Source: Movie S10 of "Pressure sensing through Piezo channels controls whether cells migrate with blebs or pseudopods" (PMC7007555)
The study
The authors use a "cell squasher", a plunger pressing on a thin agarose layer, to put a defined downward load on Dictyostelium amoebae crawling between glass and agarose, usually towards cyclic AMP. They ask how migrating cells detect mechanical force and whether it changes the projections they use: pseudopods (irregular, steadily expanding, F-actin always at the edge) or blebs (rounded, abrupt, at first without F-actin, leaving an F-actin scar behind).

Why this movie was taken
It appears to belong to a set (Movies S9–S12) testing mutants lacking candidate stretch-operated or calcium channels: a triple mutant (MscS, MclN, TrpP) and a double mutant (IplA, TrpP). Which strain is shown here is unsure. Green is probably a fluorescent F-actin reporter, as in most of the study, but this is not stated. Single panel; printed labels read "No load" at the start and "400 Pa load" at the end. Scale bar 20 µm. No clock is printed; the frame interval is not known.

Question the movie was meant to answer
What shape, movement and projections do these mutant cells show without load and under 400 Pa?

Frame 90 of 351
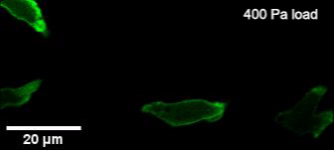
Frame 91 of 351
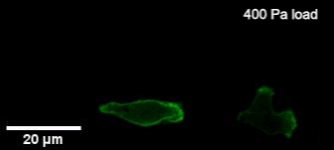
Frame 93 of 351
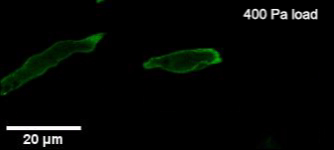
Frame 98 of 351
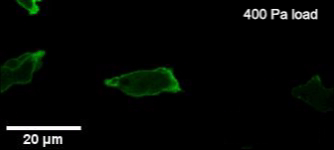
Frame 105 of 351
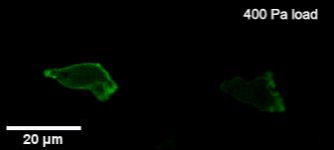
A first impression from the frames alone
Probable blebs cluster while the sample is moving, then become rare although the load stays on. Dim, thin-rimmed bulges over persistent actin lines appear in two cells around frames 90-105, while the cells are being displaced. From 122 to 351 the load label remains, but such events are sparse and pseudopods dominate. Either these cells respond briefly and adapt, or the trigger is the shear or rate of loading and not sustained pressure. The distinction matters for what the cell senses. If the mutants lack a calcium or stretch channel, a purely mechanical burst (raised pressure, torn cortex) could survive while the sustained, signalled switch is lost. That last step is inference.

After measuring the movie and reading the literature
Squashed amoeba blebs early, pauses, blebs again
In 1 movie, 2 of 3 mutant amoebae formed pressure blisters as the weight came down, and the 1 cell that could be followed then crawled mostly with ordinary actin-rich fronts before blistering again late, with no sample movement.

Dictyostelium cells push forward with actin-filled pseudopods or with blebs, blisters of membrane that leave an actin line behind. The paper reports that 400 Pa switches cells to blebs within seconds and for as long as load is held. This movie shows a triple channel mutant said to switch normally.

First, what went against the finding. When I re-scored the one cell that can be followed in shuffled windows, clear blebs fell in 2 of 4 windows during displacement, but also in 3 of 5 late windows with no displacement. Displacement was not reliably above the pre-load period (0 of 9 clear, 4 of 9 including weak). I knew the frames already, so the blinding is partial. The test that would separate shear from pressure, a slow ramp or sliding without load, is not in these movies.

What is seen. The label changes at frame 89 and the image jumps and slides to about 110. Meanwhile 2 of 3 cells form dim bulges over persistent actin lines: the left cell from 97, the middle cell at 90-93 and 102-106. The right cell does not, in the frames examined. From there to about frame 306 the middle cell has a clear bleb in only 1 of 21 windows, at 219-223. Blebs return at 309-311, 320-324 and 339-342. So the lull is real in this cell, and the decline is not permanent.

The first reader's meaning is not supported. In the double mutant of S12 the image moves less than 1 px per frame after the label, and the first clear bleb comes more than 50 frames later. Both mutants bleb heavily under steady load in S9 and S11, and their bleb share is near wild type in SI Fig. S6C, which contradicts a lost sustained switch. Wild-type S5 carries author bleb marks to near the end, but wild-type S13 carries few, so sparse blebbing is not special to mutants.

The best reading, untested, is ordinary load-onset blebbing in an unevenly blebbing cell; the triple mutant's box plot reaches down to about 22%. Weak or delayed load on this cell remains possible: no rise over pre-load is proven and area stays flat, though speed falls to about 55%.

What remains is a mismatch: S10 and S12 are captioned as switching to blebs, yet these 2 cells mostly show pseudopods over the filmed period. The frame interval is also doubtful, so rates per minute are unsafe. A blinded count of many cells from time zero, with a known clock and load log, would settle it.

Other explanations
1. Load on this cell was small, delayed or relaxed; about 0.2. For: no reliable rise over pre-load, no area rise. Against: speed stays lower; S5 area is also flat although it blebs. Needs the load log or cell height; neither is available.
2. Ramp rate or lateral shear is the trigger, not pressure; about 0.08. Against: late blebs equal the displacement period with no displacement; S12 first blebs clearly more than 50 frames after its label with under 1 px/frame movement; S9 and S11 bleb at steady load. Ramp and sliding coincide, and the needed shear-only or slow-ramp test is not in these movies.
3. Mutants keep a passive burst and lose the sustained switch; about 0.02. Against: S9, S11, SI Fig. S6C. 
4. Ruffles or motion distortion; about 0.1. Against: scar plus dim cap over several frames, also when still. A membrane marker, which would settle it, is absent.

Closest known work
Nearest: PMC7007555 (opened), the source: load-onset blebs in the same device and strain are known. What is left: a lull of about 200 frames in 1 cell. PMC13645677 (opened, passages): confined cultured cells show a passive then an active phase, with varied responses and 8 of 24 not blebbing; stress is measured, and no fading bleb burst. PMC9016622 (opened, passages): gentle compression or Piezo1 activation suppresses blebs in breast cancer cells; different system, opposite sign. PMC5051935 (not opened; abstract): Dictyostelium blebs in confined channels, no ramp. The uniaxial-compression method paper was not found in the open collection.

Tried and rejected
Claim that blebs peak during displacement: dropped, because the shuffled score gives 2 of 4 windows against 3 of 5 late. Dim-gain detector: a looser version flagged 204 events; the stricter one flags S9 often (40 in 159 frames) and S5 after load, but misses standing blebs in S11 and catches pseudopods. Ridge detector: positive in every frame of every movie. Area as a flattening readout: does not discriminate. Out-of-focus frames 110-111 and 145-146 not scored as blebs.

